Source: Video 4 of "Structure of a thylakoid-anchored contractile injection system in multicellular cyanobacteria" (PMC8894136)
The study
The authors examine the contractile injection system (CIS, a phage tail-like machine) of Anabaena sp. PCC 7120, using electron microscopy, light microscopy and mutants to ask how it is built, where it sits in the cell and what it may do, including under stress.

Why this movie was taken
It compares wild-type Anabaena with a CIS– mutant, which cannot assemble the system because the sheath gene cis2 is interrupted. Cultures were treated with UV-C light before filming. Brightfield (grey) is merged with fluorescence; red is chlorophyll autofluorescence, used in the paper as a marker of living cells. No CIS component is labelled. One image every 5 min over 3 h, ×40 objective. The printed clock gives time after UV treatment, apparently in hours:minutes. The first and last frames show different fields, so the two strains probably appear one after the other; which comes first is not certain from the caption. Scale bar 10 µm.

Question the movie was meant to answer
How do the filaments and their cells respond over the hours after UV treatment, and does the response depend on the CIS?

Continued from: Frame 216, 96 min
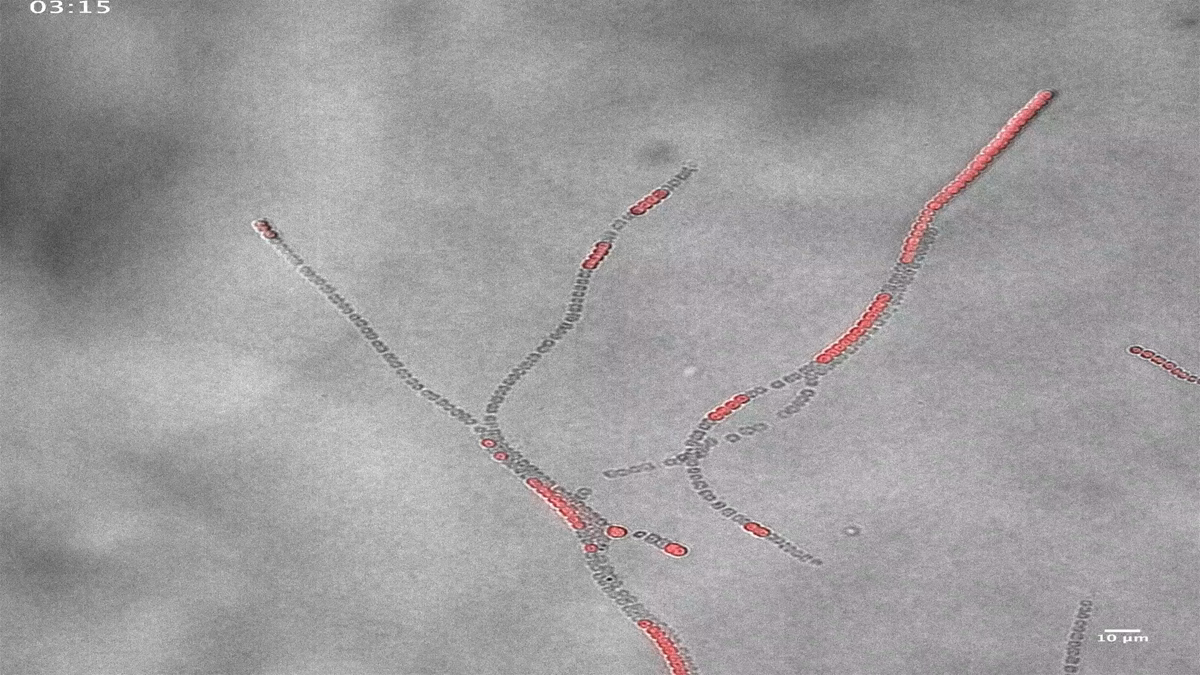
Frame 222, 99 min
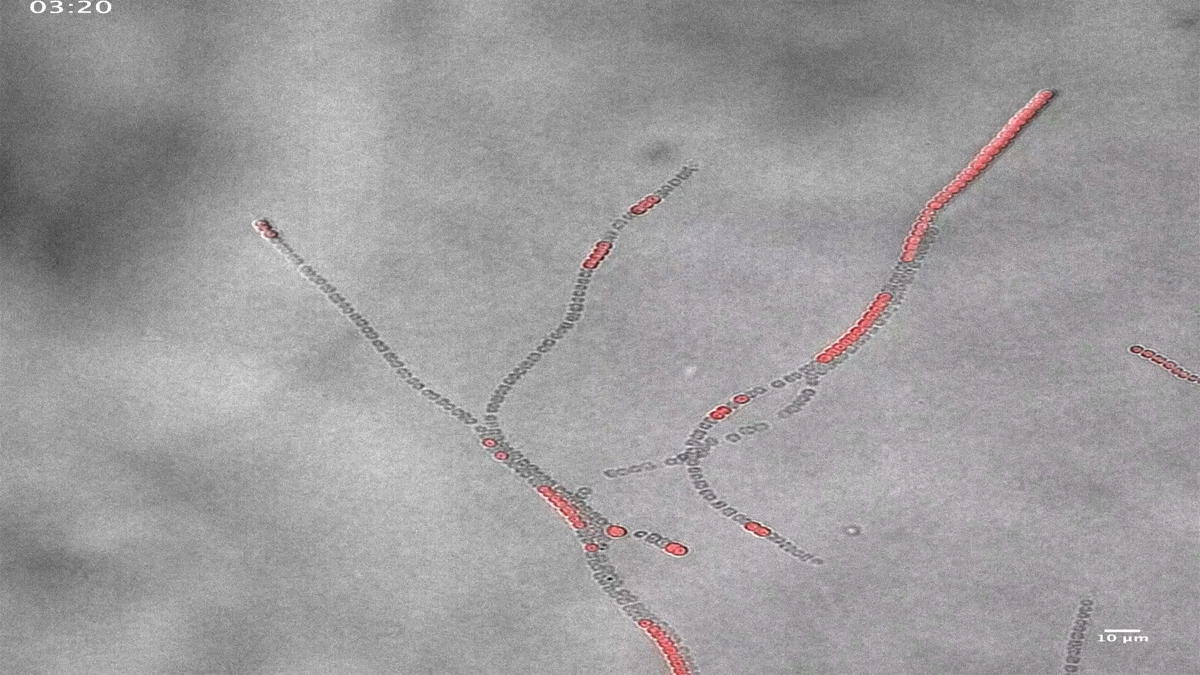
Lysis has slowed to single cells at the remaining islands, after the wholesale collapse of the left filament and the bundle. By 3 h 20 min on the printed clock, the middle filament's outer island has lost about one cell on its free-end side, and the upper-bundle island has lost one or two at the end away from the junction. Both losses border existing ghosts, consistent with a trigger moving along the chain. In the curved filament's short island just above the crossing, however, at least one interior cell has lost its chlorophyll, separating a lone cell from a pair, so position beside a gap does not fully set the order of death. The small island farther down, nearer its lower end, is unchanged.

The curved filament's two longer runs, the left filament's tip cells and the enlarged survivors at the junction all persist next to ghosts. The slower pace probably reflects survivors with less damage, better repair or sealed junctions, although five minutes is too short to show lasting resistance.

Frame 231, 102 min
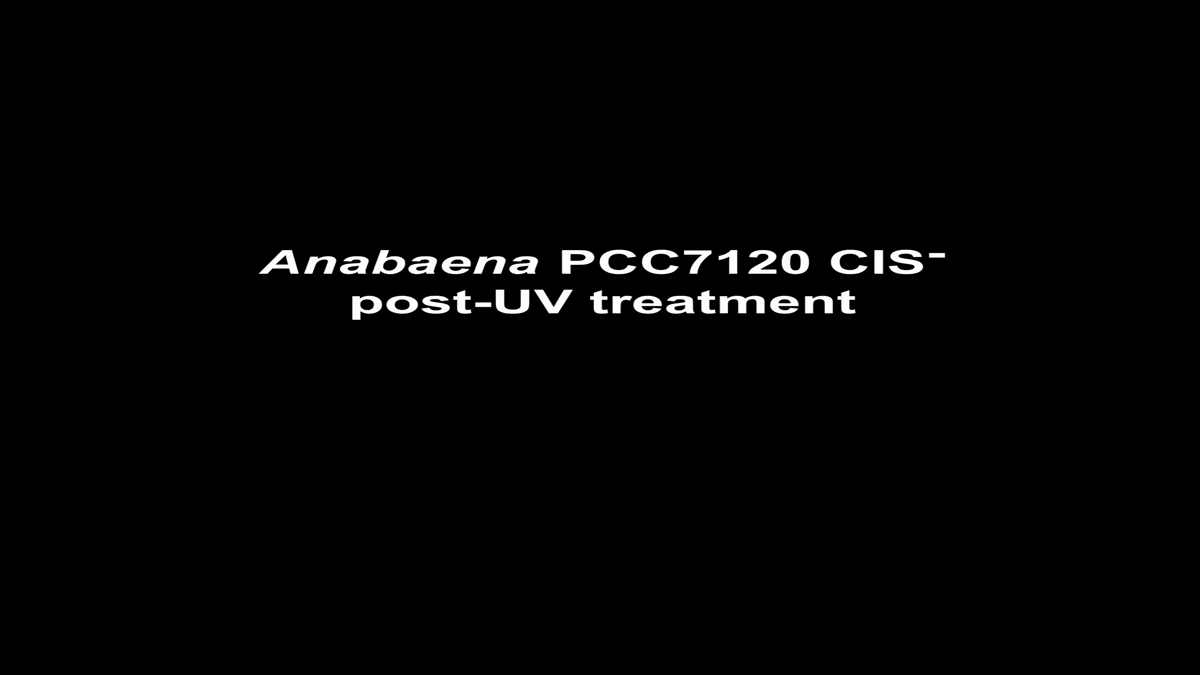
No cells are in view. The title announces the CIS– mutant, and the opening title named the field just finished as wild type. The lysis described so far therefore happened in cells able to assemble the CIS on their thylakoids: no visible deaths through 45 min after UV, then abrupt, patchy chlorophyll loss that left mostly rows of ghosts by 3 h 20 min, with about a quarter of the starting chlorophyll-bearing area still present.

This makes CIS involvement possible but does not show it. If contraction helps rupture the cell membranes, mutant cells, whose sheath gene is interrupted, should keep chlorophyll longer or die without forming such ghosts. If UV damage alone is enough, they should empty on a similar schedule. The useful comparisons are the delay to first lysis, its spread between joined cells, and the surviving fraction, bearing in mind that one field per strain may also differ in UV dose or culture state.

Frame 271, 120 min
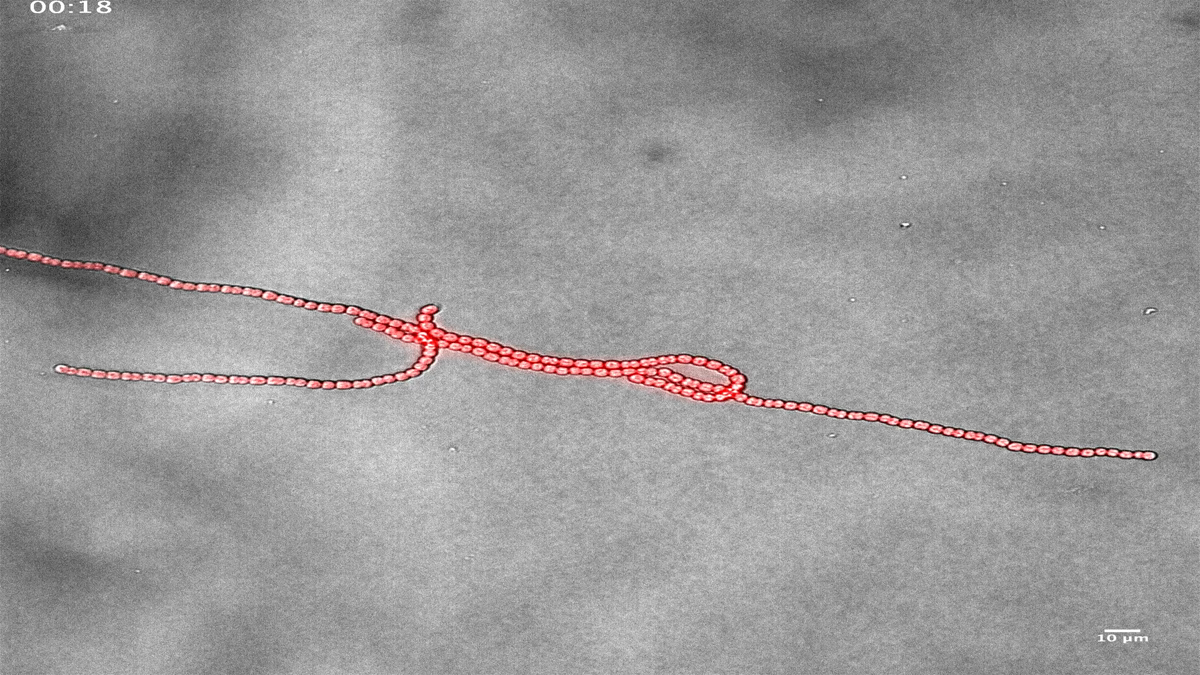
The CIS– mutant begins in much the same state as the wild type: at 18 min after UV on its printed clock, its cells still form continuous chains, every clearly resolved cell contains chlorophyll, and no rows of ghosts are visible. The mutant therefore builds pigmented, multicellular filaments without a functional sheath, so any later difference is unlikely to reflect an obvious prior defect in filament structure or pigmentation. Chlorophyll looks stronger where filaments run side by side or fold into a loop than in the single arms, most likely because neighbouring signals add up.

This does not yet show protection. The wild type was also largely intact at 20 min and had no visible deaths until about 45–50 min, so UV lesions may already be present here without having ruptured membranes. The informative period starts around 50 min. These cells also lack the swollen, irregular shapes seen in parts of the wild-type field, so the starting physiology may differ somewhat.

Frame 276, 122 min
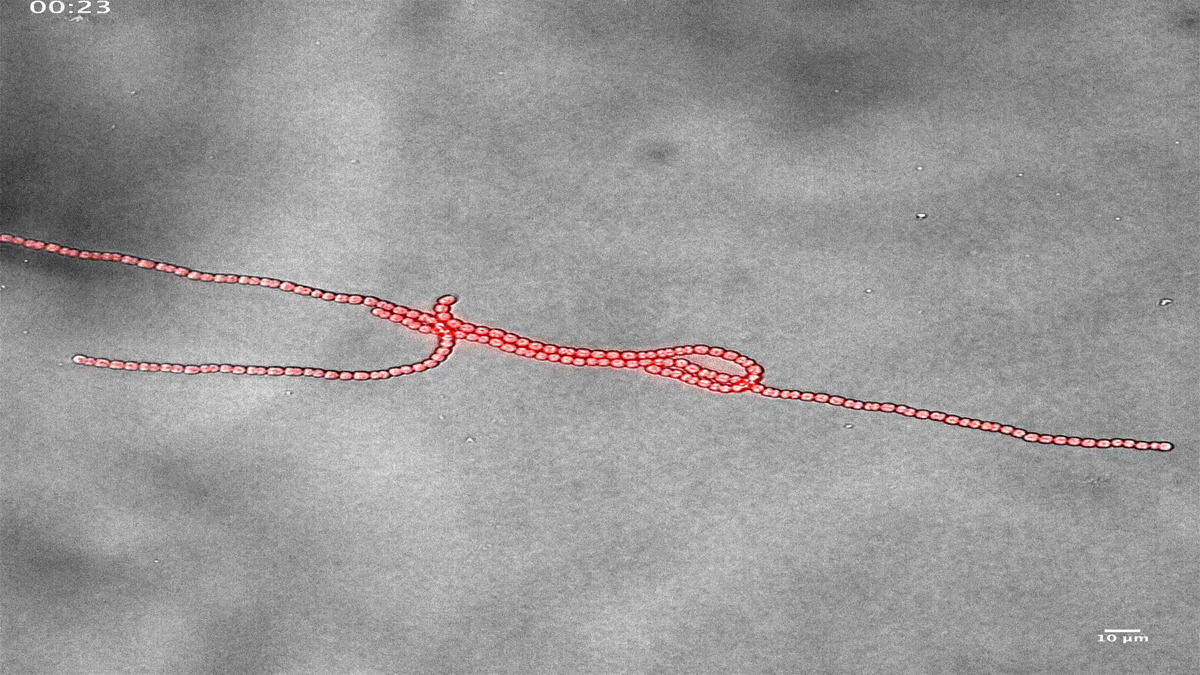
The CIS– filaments show no visible response between 18 and 23 min after UV on the printed clock. The chains remain joined through the paired stretch, the loop and the single arms, and no cell loses its chlorophyll or outline. The whole field shifts together, surrounding particles included, so this is stage drift and not gliding.

The membranes and most of the pigment-bearing thylakoids therefore still hold, which matches the wild type at this age and says nothing yet about CIS dependence. DNA and photosystem lesions made during exposure are probably present, with repair or oxidative stress under way, but neither would necessarily alter chlorophyll fluorescence this early. The tightly folded loop and the crossing also stay intact, so bending and contact between filaments are not rupturing cells at this stage.

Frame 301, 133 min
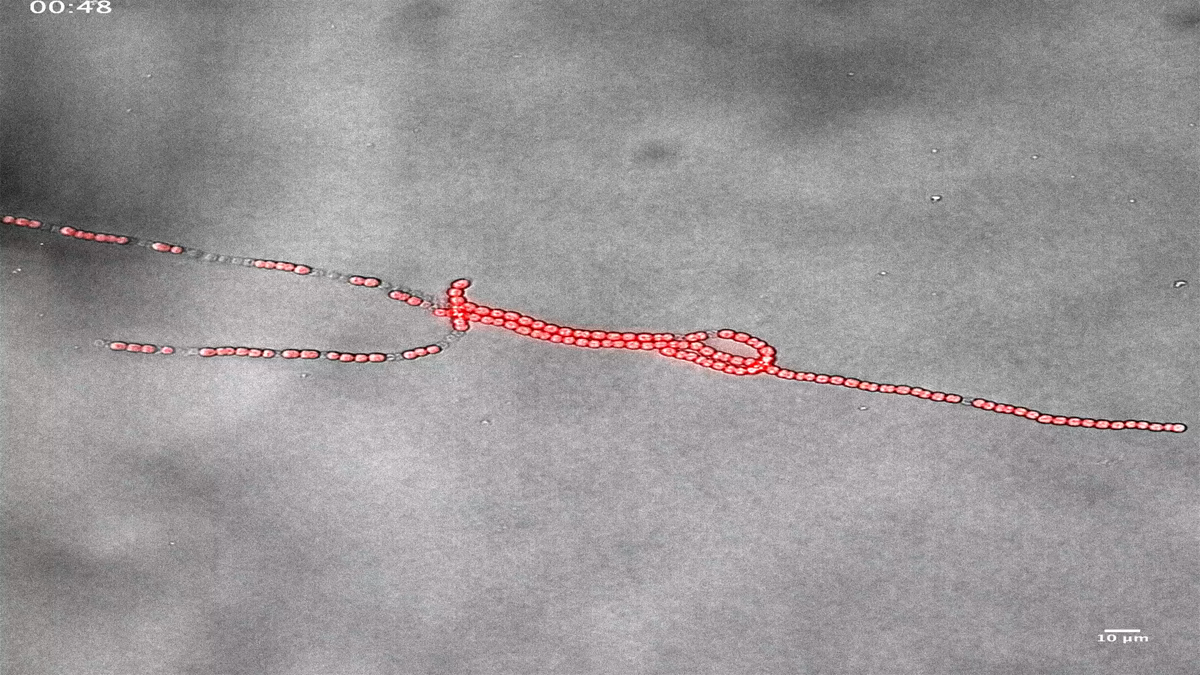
The CIS– mutant lyses too, and earlier than the wild type did in its field, so a functional CIS is not required for this death. The first loss comes at 33 min on the printed clock, when about one cell empties in the long outer arm beside the crossing; at 28 min the chains were whole. By 38 min that gap has lengthened and another has opened midway along the arm. By 43 min new gaps open in that arm, in the curved arm near the crossing and in the opposite single arm. By 48 min the long arm is pigmented islands between ghosts, the curved arm has several short gaps, and a few cells in the loop have emptied.

Pale, cell-shaped ghosts form here as well, so CIS contraction is not needed to leave such remnants, although brightfield cannot show whether they match wild-type ghosts in membrane structure. This weakens the CIS-driven explanation; UV damage or another lytic pathway is enough. Many separate starts within 15 minutes suggest cells reaching a threshold nearly together. The paired stretch remains largely intact, perhaps through different damage or physiology. The earlier onset, from one field, could reflect dose or culture state and does not establish that CIS protects.

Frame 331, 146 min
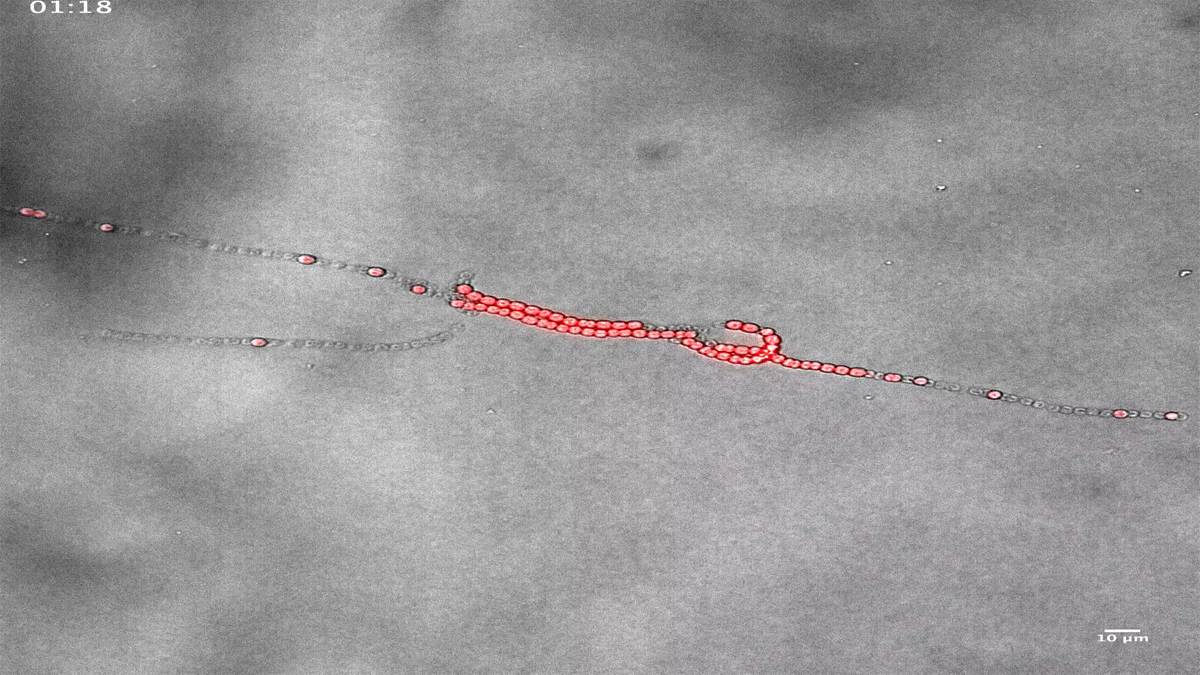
The CIS– mutant now loses most of its single arms, so lacking a functional sheath does not slow this collapse. Between 48 min and 1 h 18 min on the printed clock, cells at the gap edges empty step by step: the curved arm shrinks to one pigmented cell, and the long arm to a few singles and a pair. In the opposite arm one gap widens first; then the outer run, whole until about 58 min, breaks up within ten minutes, while the stretch nearest the loop largely holds.

The paired stretch is breached too. One filament opens a gap near the loop by 53 min that later lengthens, yet its touching partner stays pigmented, so death again follows the chain and not contact. Lone survivors among ghosts, some lasting at least 15 minutes, argue against an unstoppable trigger; lower damage or sealed junctions could protect them. The paired cells' longer survival might reflect mutual UV shading, but that is a guess. Wild-type filaments were mostly still pigmented at this age, though one field per strain cannot establish that CIS delays lysis.

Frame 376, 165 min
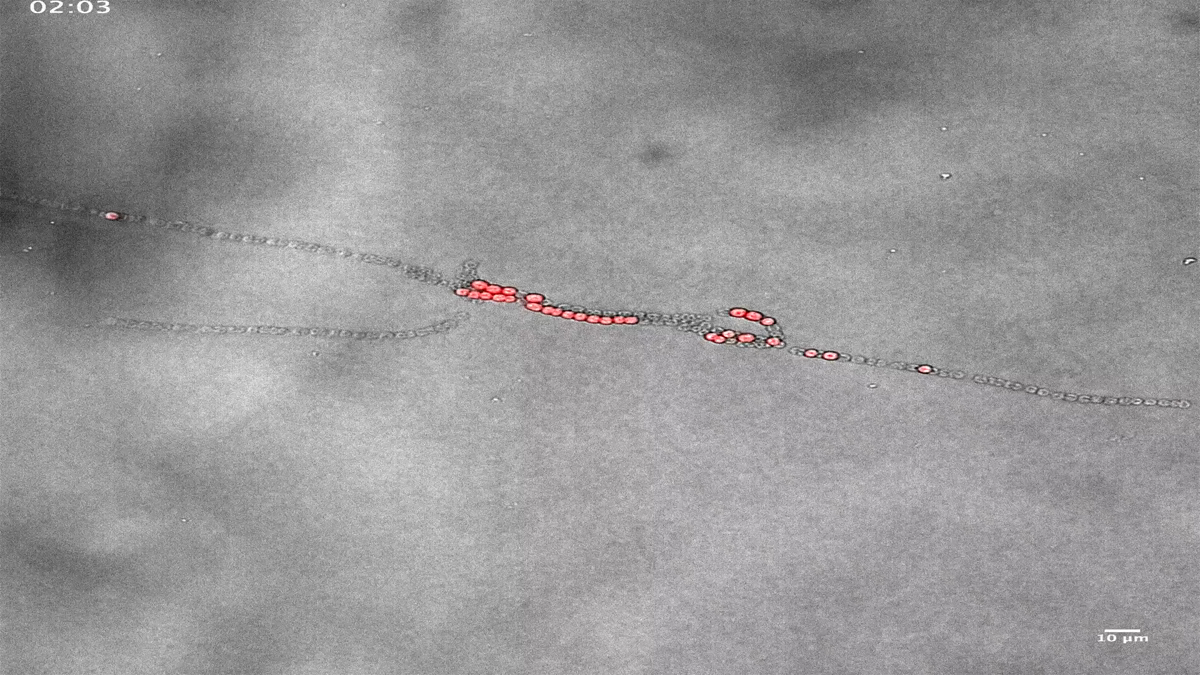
Lysis now reaches the CIS– mutant's protected-looking core, so the paired stretch and loop were slower to fail, not exempt. The largest loss comes between 1 h 23 min and 1 h 33 min on the printed clock, when one paired filament loses most of its middle run and its partner opens a gap beside the loop. That partner otherwise stays largely pigmented along the ghosts, again showing that touching dead cells is not enough to kill. It also weakens my guess of mutual UV shading, since pairing gave one filament no lasting protection.

Death then proceeds more gradually. By 1 h 48 min a gap separates the loop from the opposite arm, and by 2 h 03 min the loop itself is short islands. Yet one lone cell in the long arm outlasts these 45 minutes among ghosts, probably through less damage, better repair or sealed junctions. At this age wild-type filaments were mostly pigmented apart from the first to die. A functional CIS is therefore unnecessary for extensive lysis, but protection remains unproven from one field.

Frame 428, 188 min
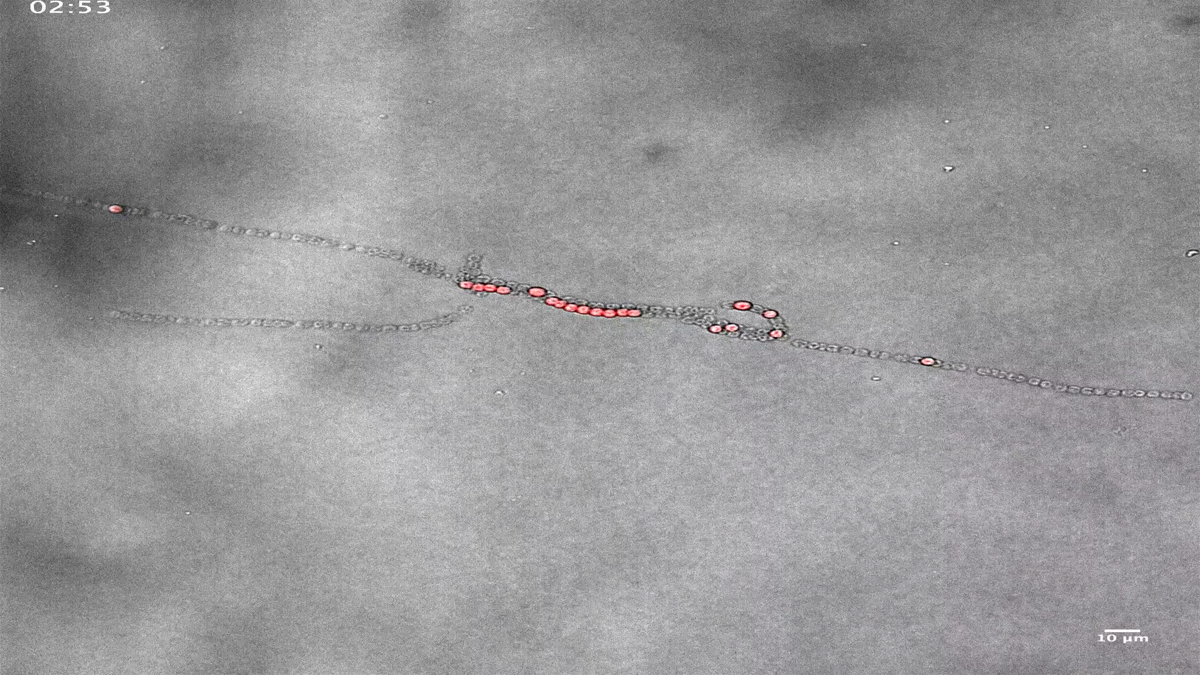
The CIS– mutant has moved from mass lysis into slow loss of its last survivors, leaving rows of ghosts and few pigmented cells. Most remaining deaths come early: between 2 h 03 min and 2 h 18 min on the printed clock, the upper filament beside the crossing loses its last cells there, while about four in the touching filament stay pigmented. The loop and opposite arm then thin by single cells until 2 h 38 min. After that the only clear loss is one cell, at 2 h 48 min, from the crossing-side end of the paired stretch's main run. About a tenth of the starting chlorophyll-bearing area is left, while the wild type still had more than half at this age.

The survivors probably have less damage, better repair or sealed junctions. The long arm's lone cell has lasted nearly two hours among ghosts without dimming, and the paired stretch's main run barely shrinks, so dead neighbours do not doom a cell. The main run also keeps its brightness, so chlorophyll loss remains abrupt and cell by cell rather than a general fading. Ghosts formed two hours ago still hold their row, so the remnants are stable; whether residual envelope or thylakoid bodies give them that stability cannot be seen here. Final collapse clearly needs no functional CIS; whether CIS alters its timing remains unresolved.

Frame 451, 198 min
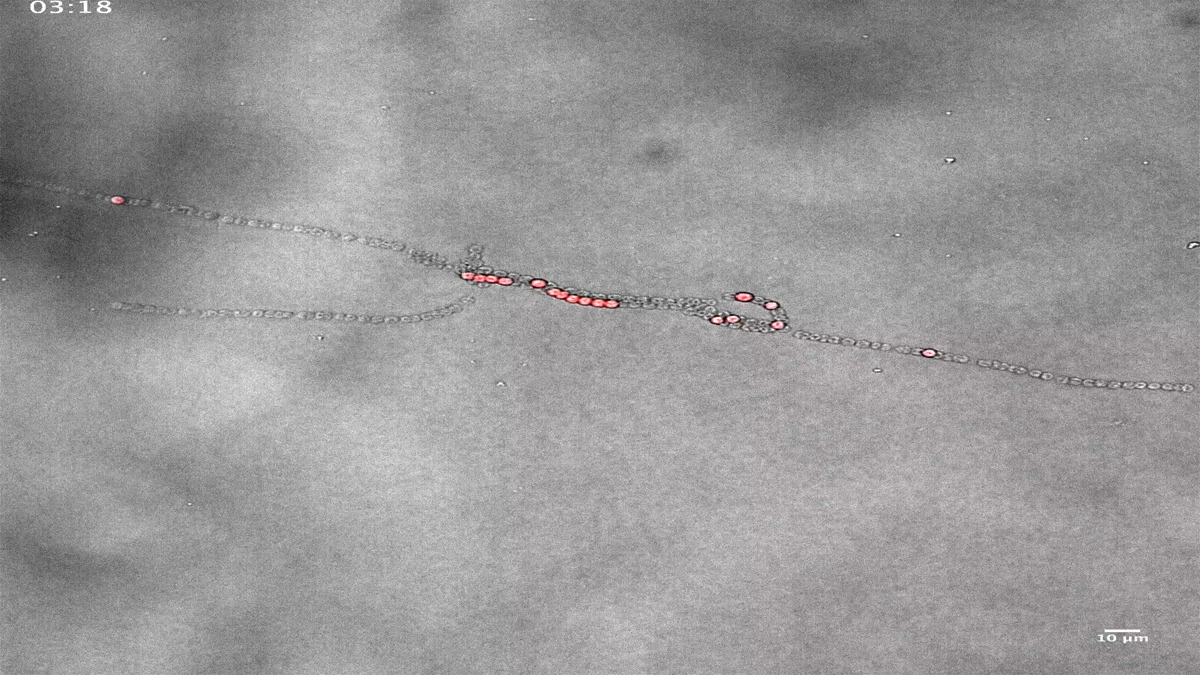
Lysis in the CIS– mutant has nearly stopped, leaving a small set of survivors. The only clear loss comes in the first five minutes: between 2 h 53 min and 2 h 58 min on the printed clock, the paired stretch's main run loses about two adjoining cells at its loop-side end, next to existing ghosts. Then no further cell empties through 3 h 18 min. The four cells by the crossing, the loop survivors and the lone cells in both outer arms keep their chlorophyll.

That late, abrupt loss of neighbours again fits either a trigger passing along the chain or sister cells with similar damage, but the stop shows that bordering a ghost is not enough to kill. Survivors probably have less damage, better repair or sealed junctions; retained chlorophyll does not prove they can still divide. Both strains become rows of ghosts, so lysis does not need a functional CIS, but they end in different states: the mutant is on a plateau with about a tenth of its starting chlorophyll-bearing area, whereas the wild type had about a quarter after a steep late fall. Any effect on timing would need replicate fields.

